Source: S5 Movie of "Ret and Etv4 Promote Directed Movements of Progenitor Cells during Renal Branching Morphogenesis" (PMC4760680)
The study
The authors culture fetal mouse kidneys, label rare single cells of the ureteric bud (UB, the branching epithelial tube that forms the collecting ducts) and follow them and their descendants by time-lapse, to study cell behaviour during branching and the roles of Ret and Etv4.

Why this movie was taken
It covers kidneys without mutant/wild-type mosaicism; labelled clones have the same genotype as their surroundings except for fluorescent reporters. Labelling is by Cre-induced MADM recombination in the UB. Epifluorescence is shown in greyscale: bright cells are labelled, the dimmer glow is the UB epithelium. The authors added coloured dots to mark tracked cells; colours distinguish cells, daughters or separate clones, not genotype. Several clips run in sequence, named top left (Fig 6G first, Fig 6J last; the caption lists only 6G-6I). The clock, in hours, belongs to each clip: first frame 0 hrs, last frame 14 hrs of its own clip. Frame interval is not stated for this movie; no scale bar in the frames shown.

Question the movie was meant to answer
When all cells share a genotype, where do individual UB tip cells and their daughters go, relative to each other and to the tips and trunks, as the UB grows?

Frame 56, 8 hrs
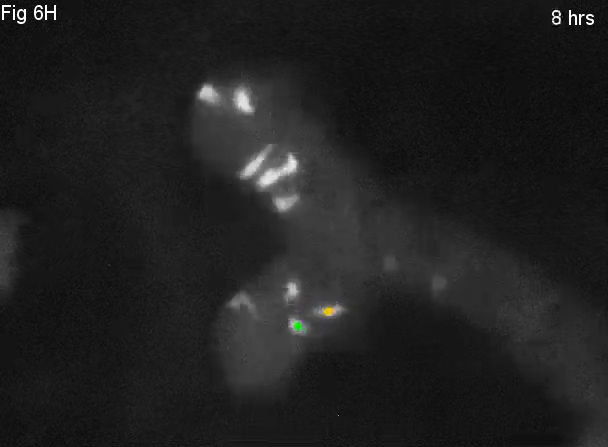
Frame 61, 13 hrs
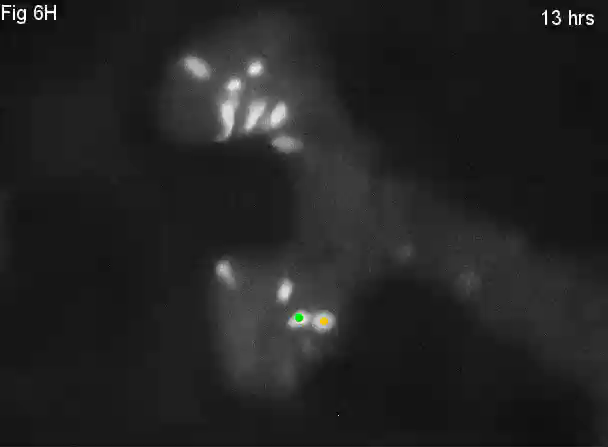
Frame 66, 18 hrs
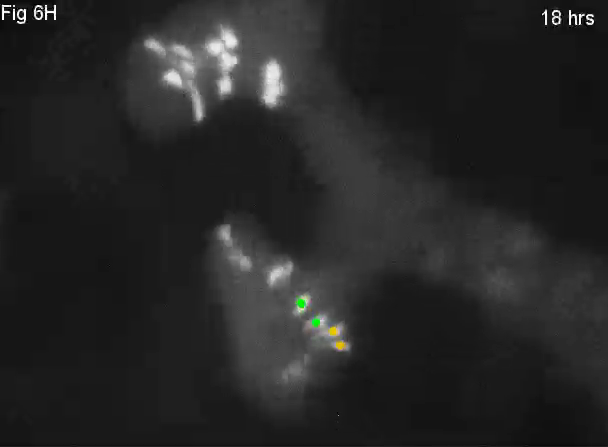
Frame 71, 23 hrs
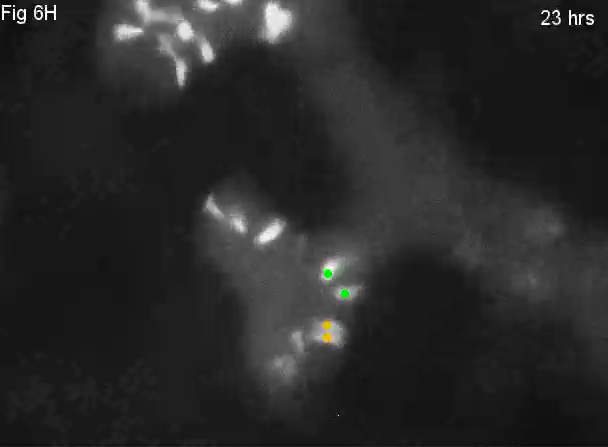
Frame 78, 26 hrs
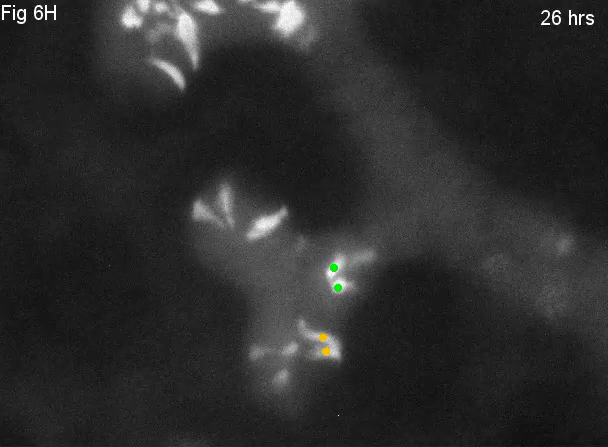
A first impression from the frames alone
Ureteric bud cells look compact for many hours before dividing. The 6H cell already looks like a round, bright-rimmed body at 6-10 hrs but becomes two only around 14-15 hrs. The 6I cleft-side daughter shortens from a spindle to a compact body by 10-11 hrs and becomes two only by 20 hrs. Its sister is also short for hours before splitting by 16 hrs. Earlier notes treated the 6I case as an oddity, but it recurs in two explants. Mitotic rounding normally lasts well under an hour or two, so this is not simply mitosis. Inference: tip cells may spend late interphase with the cell body gathered near the lumen, or partly detached, before mitosis. The plain alternative is a columnar cell seen end-on.

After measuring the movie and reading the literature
Cells seen end-on may look rounded for hours
A few kidney-duct cells look compact for hours before dividing in these flat movies, but only 3 of 14 divisions I scored did so and one cell looked compact for about a day without dividing, so the look more likely reflects viewing angle and position than a preparation for division, though no depth data exist to prove that.

The test this question needs, three-dimensional shape and depth of each cell before division, could not be run. What follows is from flat images, where a tall cell seen end-on looks round.

Seen: two of the reader's three cells are compact for hours. The 6H green cell has an aspect ratio of about 1.1-1.3 from 3 to 14 h and divides by 15 h, but it already looks compact at 0-2 h, so there is no onset before division. Tip cycles are mostly 11-18 h, so the look covers most of a cycle. The 6I cleft daughter really changes, from 3.1 at 7 h to 1.3 at 11 h, then is a teardrop until it divides by 20 h. The 6I fork daughter fails: it is a rod until 13 h, shorter at 14-15 h, and two at 16 h.

Across what I could score, 3 of 14 divisions had an hours-long compact outline: 2 of 6 in this movie, 0 of 1 in S1 and 1 of 7 in S4. The S4 cell counts against my reading: its ratio is 1.0-1.4 for four hourly frames before a bright spot and division. It is broad and triangular by eye, unlike the 6I teardrop. The other 11 speak against a general phase. In 6J one cell is 2.9 times longer than wide one frame before it is two; an S1 tip cell goes 2.5, 1.1, two in successive hours.

Compactness also occurs away from division: in 6I granddaughters soon after birth and in an S1 cell that stays compact for about 22 h with no division seen. That cell is tiny in the image and might be abnormal. I did not plot shape against time since division for every cell, so independence from the cycle is suggested, not shown statistically.

Untested: cause. Viewing angle and position, plus about an hour of mitotic rounding, is my best explanation at about 75%. Rounding is documented in the source paper's S4 Fig A, at 20-40 minute spacing. Luminal gathering, loss of a basal process and G2 state are all untested.

The source's Fig 6H-I display the same compact outlines without comment. The nearest other paper I opened finds round and elongated bud cells together at all stages. The main luminal mitosis paper could not be opened. What remains is one cell, 6I cleft-side, that may truly have shortened early; its tail may belong to a neighbour. I score it low.

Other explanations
1. General late-interphase compact state of tip cells: about 4%. For: 3 of 14 divisions. Against: 11 of 14, and compact cells early in the cycle. Lumen position, basal process and G2 are all untested (no membrane, basement membrane or FUCCI marker).
2. True shortening in individual cells, possibly with a basal tail: about 15%. For: 6I cleft AR falls 3.1 to 1.3; S4 lower-right green is compact for about 4 h. Against: crowding, the tail may be a neighbour's, the S4 cell is broad and triangular at the tip edge by eye rather than gathered near the lumen, and no depth.
3. Very long or arrested mitosis: about 2%. The cells later divide; 6H green divides within 1 h of its sister.
4. Dot, blur or saturation: about 4% as sole cause. Dots hide centres, but equally dotted cells measure AR 2.5-3.2.

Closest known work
Nearest opened: PMC4760680 (source, opened). Same: rounding shortly before division, and Fig 6H-I show the compact outlines. Differs: no hours-long phase is described.
PMC12699178 (FEBS J 2025, opened by keyword): 3D segmentation of 4437 bud cells finds heterogeneous shapes including a round class at all stages, and links scarce round cells possibly to rare luminal mitosis. Differs: no timing before division in the passages read.
PMC3926506 (Packard 2013, luminal mitosis): tried, not in the open collection, so its timing of rounding and basal process is unchecked.
PMC2791877 (retina; abstract only, not opened): brief apical nuclear movement before mitosis.
Left as new: nothing established; only the unresolved 6I cleft cell.

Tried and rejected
A first batch measurement returned nothing, replaced by a check. Aspect ratios in touching frames (6H 48-50 and 61; 6I 98, 102, 106-107; late 6J) were not used. Brightness was not used because 6I display scaling changes at frames 87-92. The printed S4 measurements stop at frame 31, so later S4 shapes are by eye. Focal depth is untestable. S3 Fig 2C was too blurred, and S1 Fig 1C too crowded, to score. My earlier statement of zero repeats was wrong: it missed the S4 lower-right green cell.

